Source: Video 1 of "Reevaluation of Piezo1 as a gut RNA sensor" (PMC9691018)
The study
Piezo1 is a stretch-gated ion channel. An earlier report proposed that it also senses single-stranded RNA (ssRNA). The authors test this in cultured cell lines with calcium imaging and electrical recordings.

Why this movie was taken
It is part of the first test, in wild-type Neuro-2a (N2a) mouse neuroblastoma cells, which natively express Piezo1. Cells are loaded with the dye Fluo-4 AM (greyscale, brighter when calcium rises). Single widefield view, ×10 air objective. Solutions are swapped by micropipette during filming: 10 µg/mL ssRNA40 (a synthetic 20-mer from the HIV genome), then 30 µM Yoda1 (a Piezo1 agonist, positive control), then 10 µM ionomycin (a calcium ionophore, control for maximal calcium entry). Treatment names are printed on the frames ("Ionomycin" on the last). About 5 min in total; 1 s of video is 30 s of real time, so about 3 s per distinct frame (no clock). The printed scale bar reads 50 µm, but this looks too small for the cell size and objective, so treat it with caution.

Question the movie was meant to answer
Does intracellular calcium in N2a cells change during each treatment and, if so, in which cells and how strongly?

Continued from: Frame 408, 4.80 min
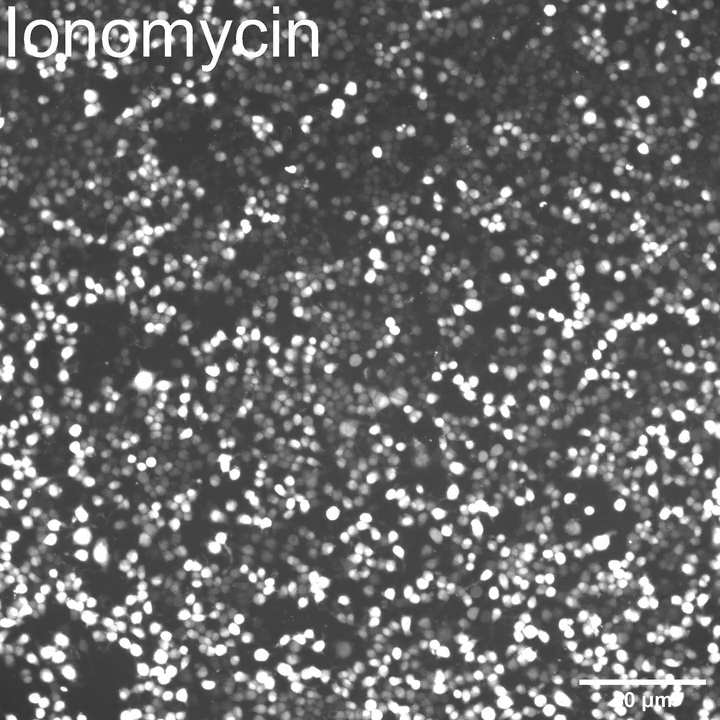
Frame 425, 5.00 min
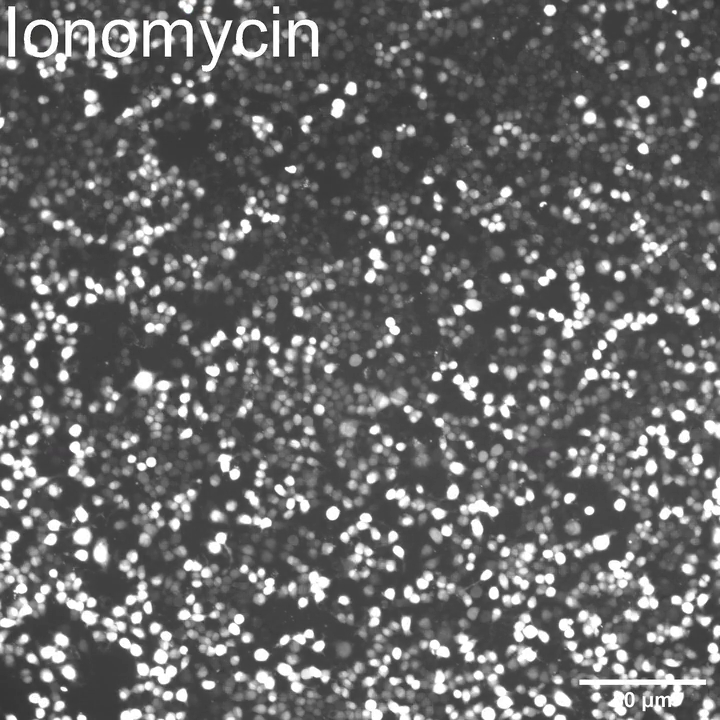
The N2a cells end the movie with the upper field still losing its ionomycin signal. Over these last 12 s, no cell clearly switches on or off, but typical cells near the top lose about a further tenth and those just below about 5%, close to the pace of the preceding half minute, while most lower-field cells hold steady. Calcium removal therefore probably still exceeds entry in the upper cells, rather than having come into balance. Bleaching alone should dim both regions, so it explains the difference poorly, although dye leak could contribute and clipping hides small losses in the brightest lower cells.

The large central cell is now almost level, dimmer than at its peak but brighter than before ionomycin. That favours calcium settling at a new, lower balance over loss of its dye.

Because many cells dimmed after their peak and others are clipped, this final brightness is a poor measure of each cell's maximum. The early ionomycin peak is the better reference for showing that cells silent in ssRNA40 could report calcium.

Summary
N2a cells hold cytosolic calcium low by pumping it out against a steep inward gradient, so opening Piezo1 or adding an ionophore should raise Fluo-4 fluorescence. The population stayed quiet through baseline (0 to about 1 min), apart from a few bright outliers; one at upper left brightened, peaked at about 0.7 min and recovered by about 1.3 min. Through roughly 80 s of ssRNA40 (from about 1.0 min) there was no shared rise; a transient haze brightened cells and gaps alike. About 60 of 1,500 cells, mostly in the lower half, climbed slowly by about a quarter, over a third of them having started earlier. Yoda1, first named at 2.52 min, began raising calcium in scattered cells by 2.57 min. About a fifth had clearly risen by 2.72 min and about half by 3.99 min, most then holding a plateau, probably because Yoda1 kept Piezo1 open while pumps offset entry. Uneven onset without a travelling front suggests that cells responded individually. Ionomycin began recruiting weak or silent cells by 4.03 min, giving the broadest rise at 4.09 to 4.14 min. Many upper-field cells then dimmed and were still dimming at 5.00 min, while most lower-field cells stayed bright.

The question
The movie answers clearly at the population level, but only partly for strength in each cell. ssRNA40 evoked no synchronous calcium rise (1.05 to 2.52 min). Slow ramps in about 4% of cells had no step at RNA addition and in part predated it, so they are weak evidence for an RNA effect, but no RNA-free control excludes one; brief or very small signals could also be missed. Yoda1 evoked a strong but uneven rise, greatest in the lower field and along the right side (2.57 to 3.99 min). Ionomycin gave the widest response, including many weak Yoda1 responders (4.09 min). Cells that were silent in RNA could therefore report calcium, and many answered a Piezo1 agonist. Display clipping, uneven loading and haze prevent ranking by brightness. One field, without Piezo1-deficient cells, cannot prove Piezo1 dependence, although mechanically evoked currents in N2a cells depend on Piezo1 in other work (PMC11474052).

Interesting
1. Many upper-field cells answered ionomycin but barely answered Yoda1. They may have fewer channels, different membrane tension or less drug. The difference is clear, its cause uncertain. Perfuse Yoda1 uniformly in tagged-Piezo1 cells, comparing response with channel abundance.

2. After ionomycin, many upper-field cells and one large central cell lost signal while most lower-field cells stayed bright. The central cell declined over some 25 s but stayed brighter than before ionomycin, so calcium clearance seems likelier than rupture. Yoda1-loaded cells may clear calcium less well, or ionomycin may have diluted locally. I am confident of the divergence, although clipping may hide losses in the brightest cells. Use a ratiometric, lower-affinity dye, with and without Yoda1 pretreatment and with external calcium removed; propidium iodide would test for rupture.

3. A small set of already moderately bright cells crept upward during ssRNA40, some from before it. Slow calcium loading in stressed cells seems likelier than RNA gating, but their climb was faster than in the baseline, so my confidence is moderate. Film matched cells given buffer alone, and Piezo1-knockout cells given RNA: ramps in both would clear RNA and Piezo1.

